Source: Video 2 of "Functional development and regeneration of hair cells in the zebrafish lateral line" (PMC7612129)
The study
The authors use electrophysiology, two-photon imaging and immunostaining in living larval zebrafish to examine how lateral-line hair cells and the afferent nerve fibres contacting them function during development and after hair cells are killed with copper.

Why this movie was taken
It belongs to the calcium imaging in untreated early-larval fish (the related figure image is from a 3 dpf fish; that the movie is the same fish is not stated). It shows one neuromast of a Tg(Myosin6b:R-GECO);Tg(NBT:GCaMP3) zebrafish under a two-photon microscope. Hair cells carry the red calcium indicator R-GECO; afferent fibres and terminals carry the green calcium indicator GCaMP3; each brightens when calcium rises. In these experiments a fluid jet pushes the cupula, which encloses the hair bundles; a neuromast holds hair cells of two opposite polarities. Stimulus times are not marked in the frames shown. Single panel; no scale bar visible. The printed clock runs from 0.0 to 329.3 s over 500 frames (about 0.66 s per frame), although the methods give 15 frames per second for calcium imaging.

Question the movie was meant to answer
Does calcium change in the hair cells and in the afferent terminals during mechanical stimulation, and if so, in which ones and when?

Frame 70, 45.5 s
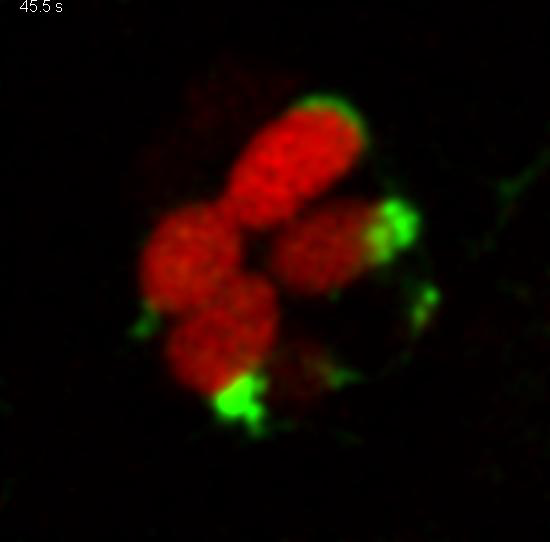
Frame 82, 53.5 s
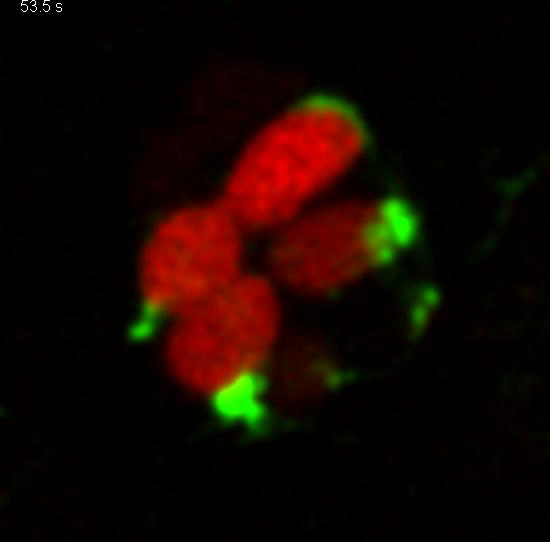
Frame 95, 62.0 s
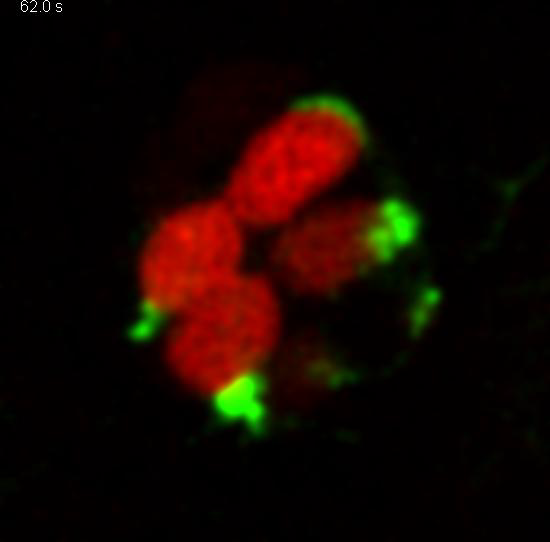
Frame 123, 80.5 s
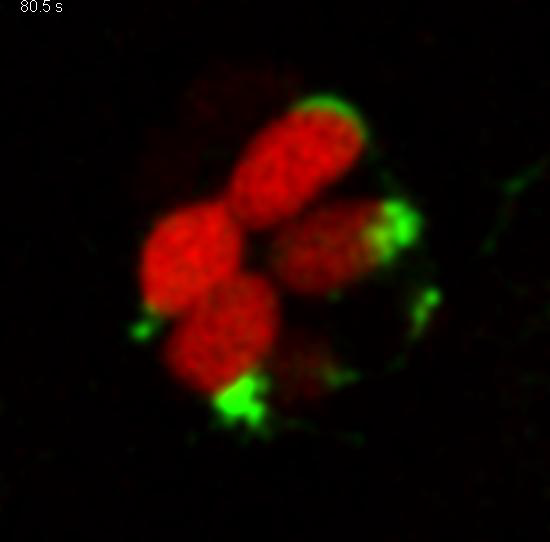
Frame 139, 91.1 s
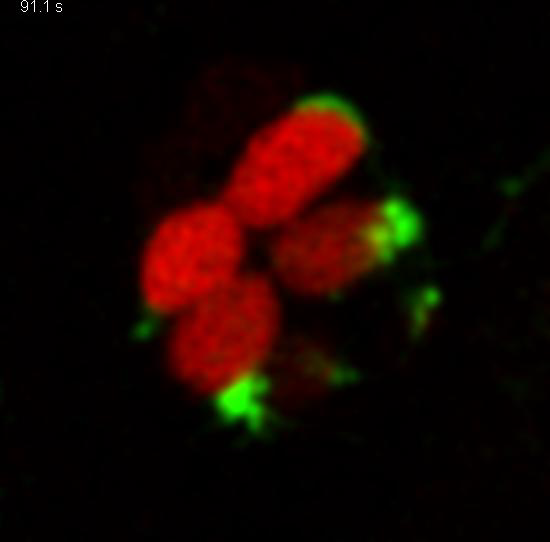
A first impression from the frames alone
Afferent calcium fades while the partner hair cell is still accumulating calcium. Seen: the small ending peaks near 65 s while the fourth clear cell's R-GECO rises until about 77 s; the inner lobe of the opposite terminal peaks near 129 s and returns almost to rest while its hair-cell body climbs until about 154 s. The pattern recurs in the third and fourth responses and in both polarity groups. Inference: release depression or afferent adaptation. The R-GECO body signal integrates slowly, but the base signal of the opposite cell also stays high while its lobe falls, so slow body filling alone does not explain it.

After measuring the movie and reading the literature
Nerve-ending calcium fades while hair-cell calcium stays high
While zebrafish hair cells are held deflected for about 3 seconds, calcium in their nerve endings peaks early and then falls although calcium in the hair-cell body is still high, which matches synaptic adaptation already published by the same laboratory.

When lateral-line hair cells are held deflected, calcium in the nerve endings beneath them peaks early and declines while calcium in the hair-cell body remains high. This is seen in 6 of 6 responses from 3 of 3 clearly responding endings, in one neuromast of one fish. Why it happens is not tested by this movie.

The decisive measurement, glutamate or calcium at the ribbon, does not exist here. The substitute went mostly against the first reader's stronger inference. Treating the red signal at the cells' basal ends as a slow sensor and working back to calcium influx reproduces the ending's decline in 5 of 6 responses for some plausible sensor decay, one at the edge. Only the small ending's second response falls below every prediction. My own earlier result, that the right ending drops well beyond presynaptic calcium, held for the body and a less basal strip but not for the extreme base, where the red signal itself peaks at 1.8-1.9 s and sags. That strip is contaminated by green; correcting for it weakens the sag without settling the matter. A high base signal therefore does not exclude a presynaptic fall, as the reader assumed.

Timing also needs correcting. Figure 5B appears to be this neuromast, and its traces span 33.3 s, or 500 frames at 15 per second, so the printed clock is about tenfold slow (inference). Steps last about 3 s. The small ending peaks 2.1 and 1.6 s after onset and keeps 0.82 and 0.71 at step end; the right inner lobe peaks at 0.4 and 0.7 s and keeps 0.30 and 0.22; the lower-left ending, in unsaturated pixels, keeps 0.69 and 0.71. The body lags the ending by 1.1-2.5 s in the two pairs timed, and much of that lag belongs to slow filling and a slow indicator. Drift, saturation and region choice do not produce the decline. One lower-right ending changed irregularly and is unclassified.

Release depression remains the best account, mainly because the same laboratory measured it: in PMC7612133 presynaptic calcium stayed at 89% of peak while glutamate fell to 14.6% and ending calcium to 14.3%, with a slowly recovering postsynaptic share. PMC6325263 reports varied adaptation of release among hair cells.

The source plots these responses in Figure 5 without remark, names adaptation only for spikes in the Figure 4 caption, and shows similar traces in Figure 9. Video 1 cannot test it.

Verdict: real, ordinary, already published. Only the simultaneous two-colour view is left, from too few synapses to add a conclusion.

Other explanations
1. Slow indicator or body filling makes the hair cell only appear to rise. For: half-rise 0.2-0.3 s at the right base vs 1.0-1.5 s in the body; explains the late body peaks well. Does not by itself make the ending fall. Near certain (90%) as cause of much of the timing gap; 10% as whole explanation.
2. Presynaptic calcium entry at the synapse itself declines. For: implied late/early influx at the extreme right base is 0.33-0.51 for a decay of 2-3 s (0.36-0.59 with the smaller bleed correction, 0.39-0.72 with the larger), and basal signals can reproduce 5 of 6 declines. Against: if R-GECO decays in 1 s, influx is 0.73-0.98; sister paper found only an 11% fall. 20% as main cause; cannot be excluded here.
3. Postsynaptic desensitisation or spike adaptation. Not testable here; sister paper's slow recovery of terminal calcium (tau 40.5 s vs 2.5 s for glutamate) supports a share. 25% as a sizeable contributor.
4. Movement, focus, bleaching, saturation. Against: slow drift, recurrence in opposite phases, shift test, unsaturated pixels. <5%.
5. Green bleed into red. Red-on-green slope 0.16-0.33 in two bright endings contaminates the extreme base and exaggerates its sag; it cannot create the ending's fall. <3%.

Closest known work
PMC7612133, 'Sensory adaptation at ribbon synapses in the zebrafish lateral line' (opened in passages; its figures not viewed). Same: Sheffield, larval lateral line, water-jet steps, NBT:GCaMP3 endings at 15 fps; presynaptic calcium sustained, glutamate and ending calcium strongly reduced. Its slow recovery of ending calcium fits the small ending's smaller second peak here (236% vs 401%), 1 of 3 endings clearly so; the right inner lobe also drops (43% to 26%), the lower-left less (50% to 42%). Differs: separate fish lines for pre- and postsynaptic calcium, 10 s steps. 
PMC6325263 (opened in passages): glutamate release adapts differently among hair cells, about 600 ms on average, some sustained, some transient.
PMC5895622 (listing only): silent hair cells, a different disconnect.
Left as new: only the simultaneous two-colour view of identified pairs.

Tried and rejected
Printed clock as real time: rejected against Fig 5. Whole lower-left ending: 12% of ROI pixels saturated, replaced by never-saturated tracked pixels. Phase correlation on single red cells gave near-zero shifts, so green endings were used for drift. My first claim that the right ending falls beyond what presynaptic calcium predicts: withdrawn, because it fails with the extreme basal signal. No known non-adapting synapse was available to validate the linear model.

